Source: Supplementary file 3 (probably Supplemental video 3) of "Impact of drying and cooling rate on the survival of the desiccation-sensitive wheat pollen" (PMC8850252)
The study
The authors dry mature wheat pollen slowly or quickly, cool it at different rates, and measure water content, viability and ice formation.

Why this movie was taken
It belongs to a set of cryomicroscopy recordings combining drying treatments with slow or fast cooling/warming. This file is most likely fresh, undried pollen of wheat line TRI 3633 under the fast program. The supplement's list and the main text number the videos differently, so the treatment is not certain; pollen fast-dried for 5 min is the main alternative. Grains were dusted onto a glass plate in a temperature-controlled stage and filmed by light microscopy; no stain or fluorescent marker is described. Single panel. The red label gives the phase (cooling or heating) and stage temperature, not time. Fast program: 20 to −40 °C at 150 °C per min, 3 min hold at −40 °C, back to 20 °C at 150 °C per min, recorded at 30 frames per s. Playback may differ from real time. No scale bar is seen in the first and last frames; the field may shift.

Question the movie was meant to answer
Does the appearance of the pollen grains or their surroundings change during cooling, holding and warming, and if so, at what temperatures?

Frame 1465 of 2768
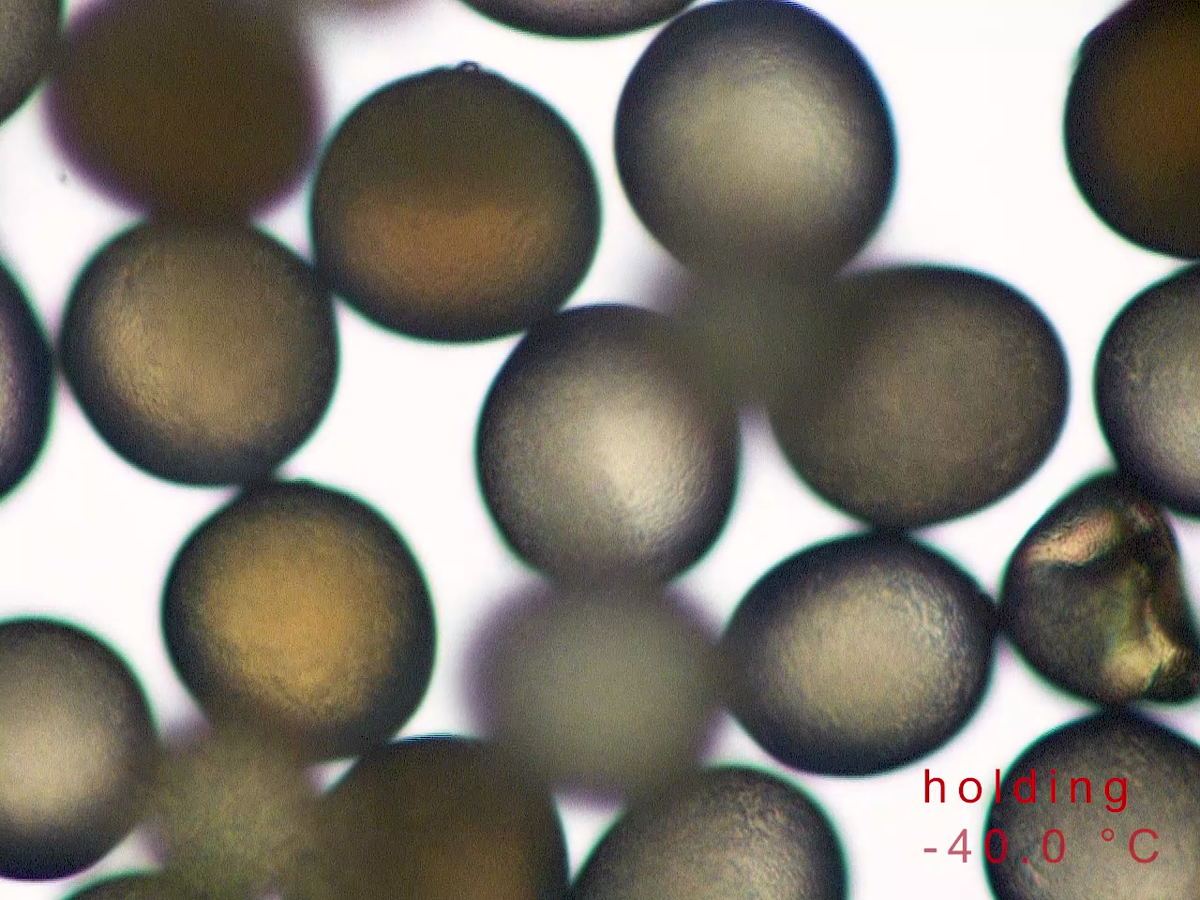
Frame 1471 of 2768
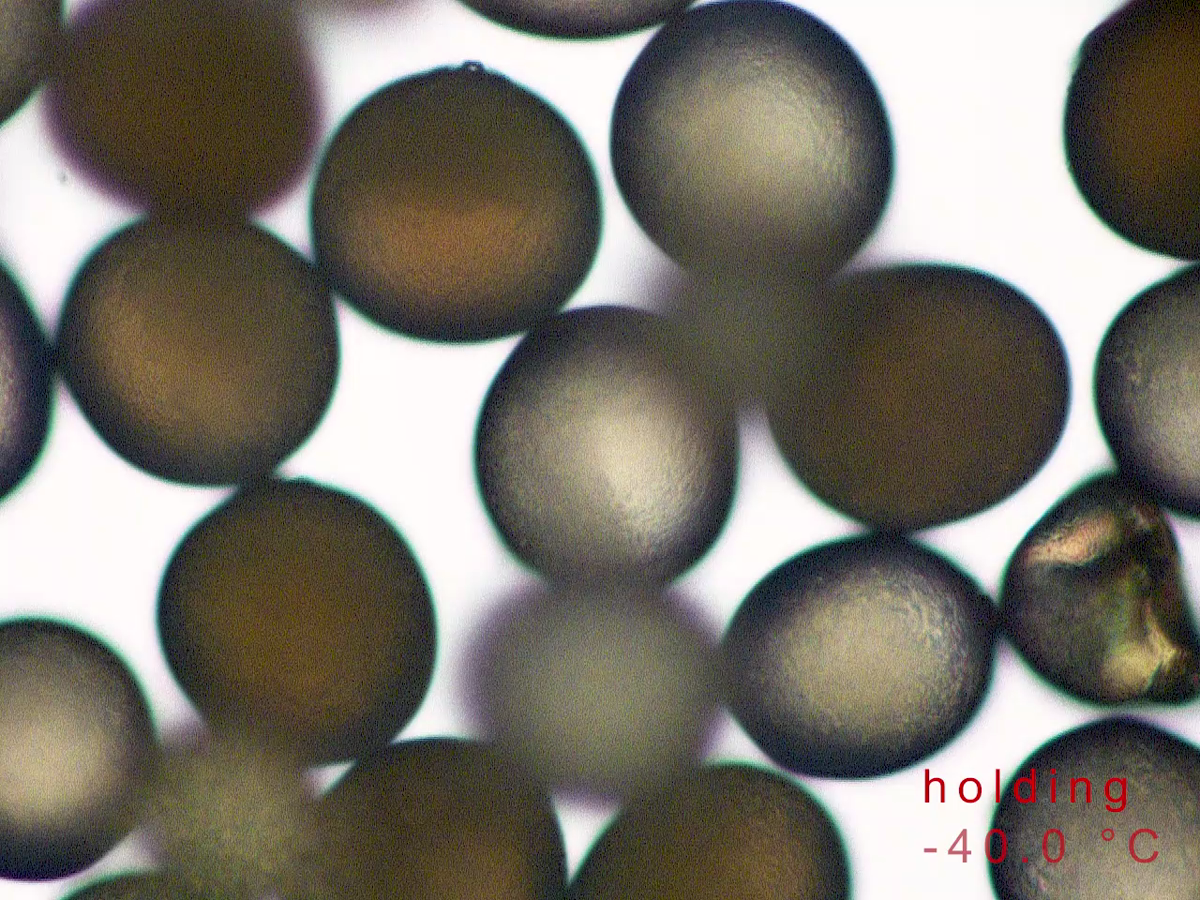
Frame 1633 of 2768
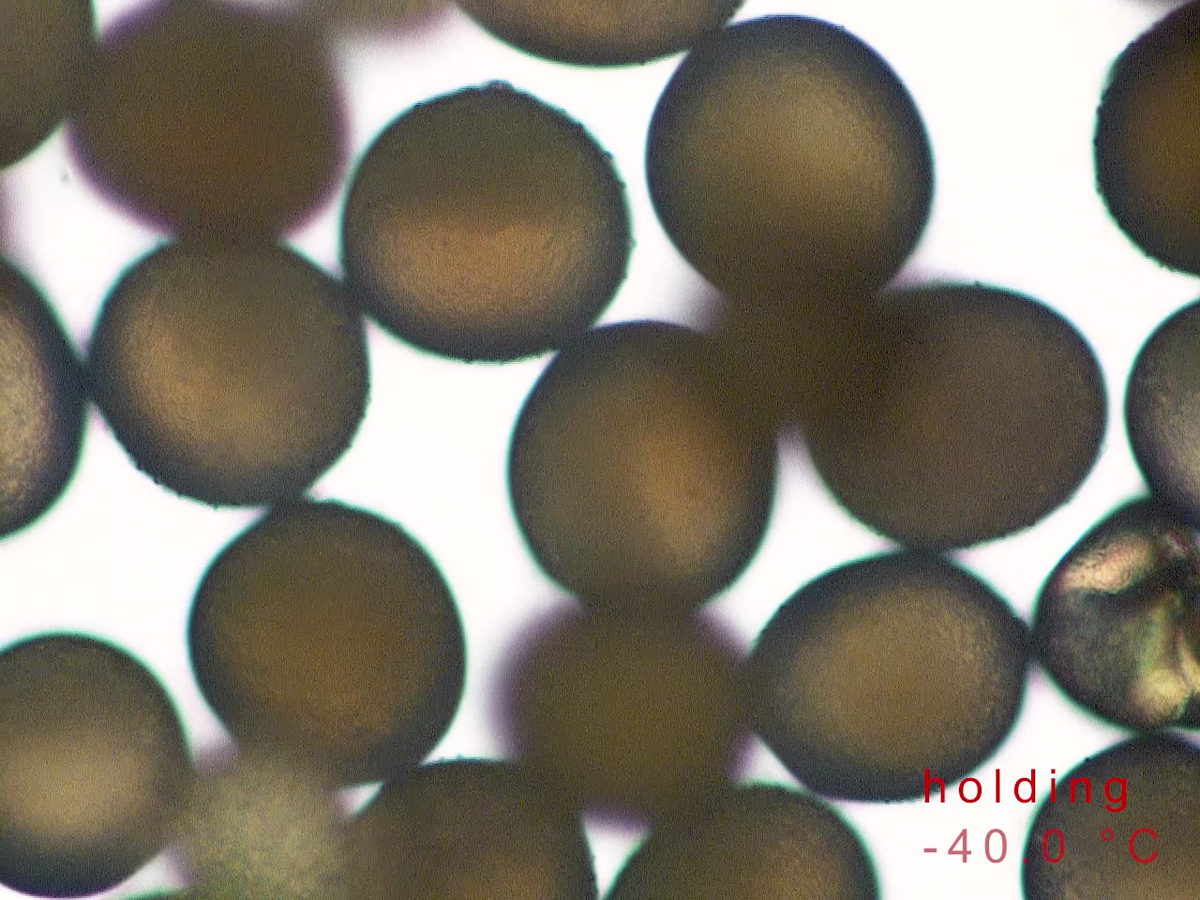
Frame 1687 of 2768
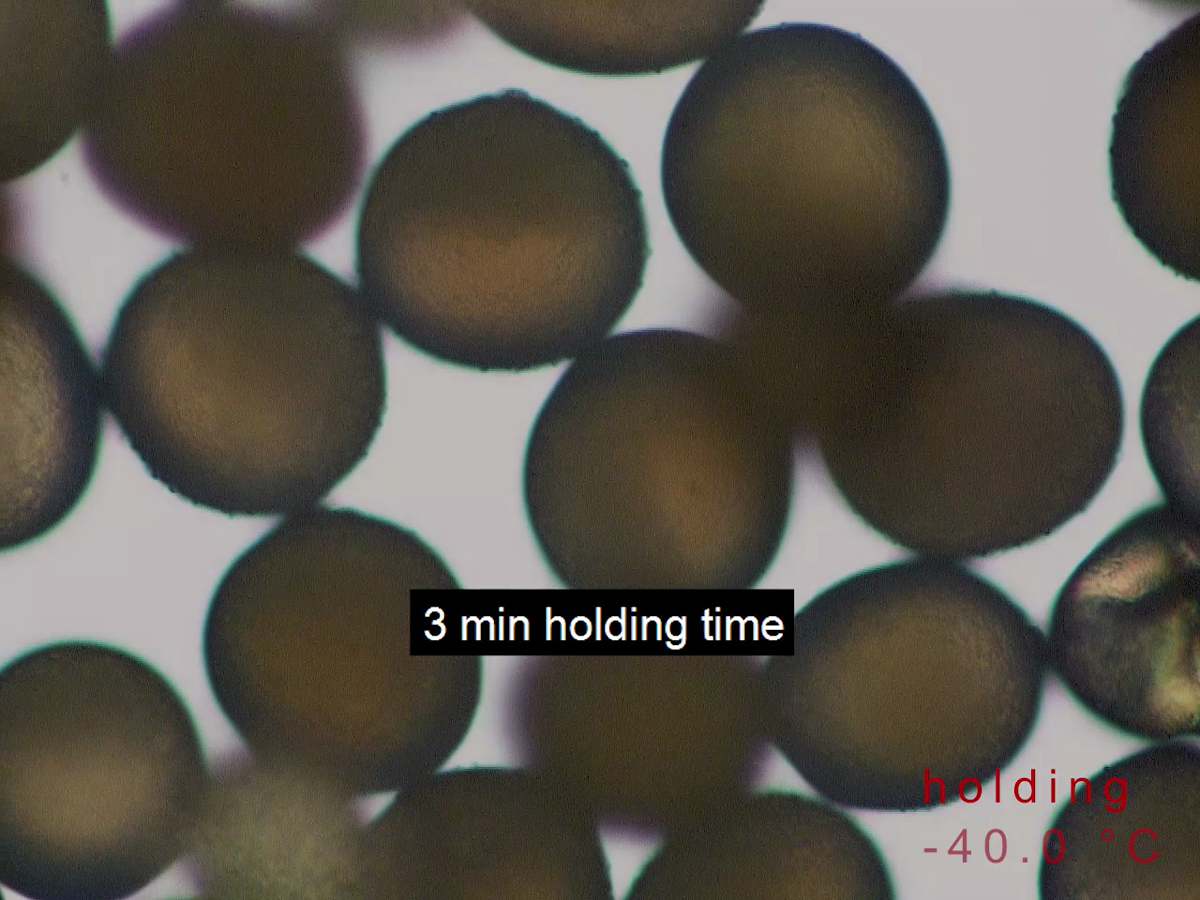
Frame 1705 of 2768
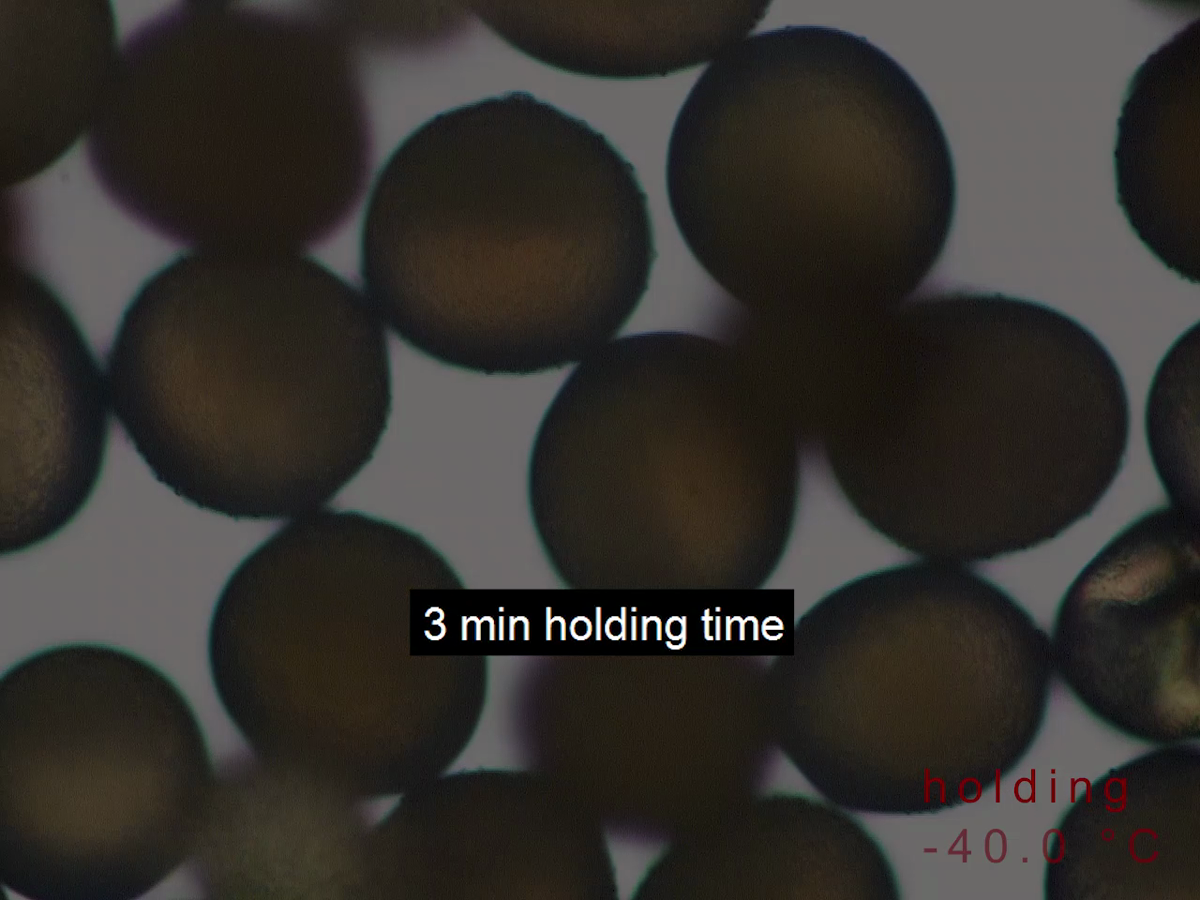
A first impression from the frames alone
The spectrum of transmitted light changes in two steps and may report ice crystal size. Seen: on freezing, the grains go from nearly neutral to a warm, long-wavelength-biased tint while part of the light still passes. During the second darkening (about 2028 to 2175) that tint disappears and they become nearly neutral and darker, then clear without becoming warm again. Established: scatterers comparable to or smaller than the wavelength remove short wavelengths more strongly, whereas larger scatterers attenuate more evenly. Inference: fine ice forms in the burst and grows past the wavelength of light early in warming. This supports recrystallisation separately from brightness alone, and may give a label-free size readout for intracellular ice.

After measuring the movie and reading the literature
Freezing pollen turns brown, then grey on warming
When wheat pollen grains freeze inside they turn brown because blue light is lost most, and around the start of warming blue light began to return before green and red in all 11 grains measured, which fits fine ice coarsening but does not prove it.

What could not be tested comes first. No ice crystals were imaged, no spectrum was taken, and after the splice this movie has no trackable unfrozen grain. The cause is therefore inference.

Wheat pollen here darkens twice: when water inside freezes during the -40 C hold, and again around the start of warming, before it clears. The first reader claimed that colour distinguishes the two and may report ice crystal size.

The colour change is real. At freezing, blue falls more than red in 11 of 11 grains, and R/B rises from about 1.7 to 4.2 in the pore-bearing and central grains. Grains not yet frozen stay flat. In the second darkening red falls most in 11 of 11 grains, and the channels bottom out in the order blue, green, red in 11 of 11, with a mean blue-to-red lag of 32 frames. At equal brightness each grain is browner while darkening than while clearing (pore grain R/B 2.96, then 1.42).

The description needs correcting. Unfrozen grains are already yellowish. Seven of eleven are still browning as the second darkening begins, and at the darkest point R/B is only back near its unfrozen value. Further greying comes with clearing.

Other movies agree in part. Colour hysteresis appears in 10 of 10 frozen grains of the two slow movies, but green precedes red in only 6, with 4 ties, and blue is too near zero to count. Unfrozen grains hold their R/G ratio in file 1 and drift slightly in file 2. File 4 browns on freezing, but channel order is unresolved. Fully dried pollen shows no darkening by eye.

Coarsening of fine ice is the best explanation, about 60%. Mie extinction peaks at smaller crystals for blue than red, matching the order. Yellow pigment, multiple scattering and newly formed fine ice probably contribute. Radii from about 0.06 to 0.25 um fit the same exponent under different models, so a size readout is not supported.

The paper mentions colour change, names both darkenings and already favours re-crystallization; Fig. 4a prints the brown and grey stages. The nearest work opened, PMC11008235, uses the gray-level minimum in DMSO solutions to separate devitrification from recrystallization. What remains new is the channel order within single cells, in one movie. Decisive tests are microspectrophotometry with locked camera settings, plus cryo-SEM or freeze-substitution at the brown and grey stages.

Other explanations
1. Camera colour balance drift: about 8%. For: exposure step at 1511-1561; no post-splice control here; in file 2 unfrozen R/G drifts 1.18 to 1.13 (U1) and 1.17 to 1.11 (U2) by 2413, while the smallest frozen change is 1.48 to 1.31 (F1); file 1 U1 R/B rises about 4.6 to 6.8. Against: J and Yb flat at freezing; file 1 U1 R/G steady at 1.52-1.56 and its R/B drifts the opposite way.
2. Neutral glare or black level: under 5%. Against: hysteresis in 11 of 11; darkest pixels at 2176 are red-biased (17/11.5/0.9).
3. Longer path through yellow pigment: about 10% alone, likely contributor to the brown. For: thawed grains are less yellow. Against: red falls most in the second darkening.
4. Devitrification or new fine ice without coarsening: about 12%. For: R/B still rising to 2071 in 7 of 11; browning deepens first in slow warming; R/G rises at blackening in file 4. Against: does not predict blue recovering first.
5. Partial melting: about 5%. For: sample lag unknown. Against: blue recovery begins near -38 C on the label; shrinking fine crystals should turn warm again.

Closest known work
Nearest opened: PMC11008235 (passages). DMSO solutions darken by scattering on warming and brighten as ice recrystallizes; the transmission minimum marks peak devitrification before recrystallization dominates. Same darken-then-clear logic; gray level only, in solution. Left as new: per-channel order and colour hysteresis inside single cells.
PMC8850252 (source, opened): same events, already favours re-crystallization; colour printed, not analysed.
PMC3338624 (passages): intracellular ice appearing in mouse oocytes on warming is recrystallization or growth of small crystals; no colour in the passages read.
Abstract only, not opened: PMC4000207 (nematode darkening, with freeze-substitution TEM), PMC4620503 (gold-particle colour probe of recrystallization, not label-free), PMC8122254 (grain size and transmittance in ceramics).
Wavelength-dependent scattering is textbook physics. Literature outside PMC was not searched.

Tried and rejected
Absolute optical-density ratios: rejected, background clipped and exposure steps. Glare floor: rejected by hysteresis. Camera colour drift: tested on unfrozen grains; absent at freezing here, small but not zero in file 2 (R/G) and file 1 (R/B). Channel order in files 1 and 2: blue first in 10 of 10 but near zero so not counted; green v red 6 earlier, 4 ties, 0 reversed. File 4: R/G rises on freezing in 5 of 5 grains that clearly froze, R/B clearly in only some; R/G rises further at blackening; blue before red in 4 of 5 with 1 tie, but images are held for many frames and green is near floor, so unresolved. Patch F6 there did not behave like the others and was left out. First tracking of other movies returned nothing. Size from exponent: rejected as model-dependent.

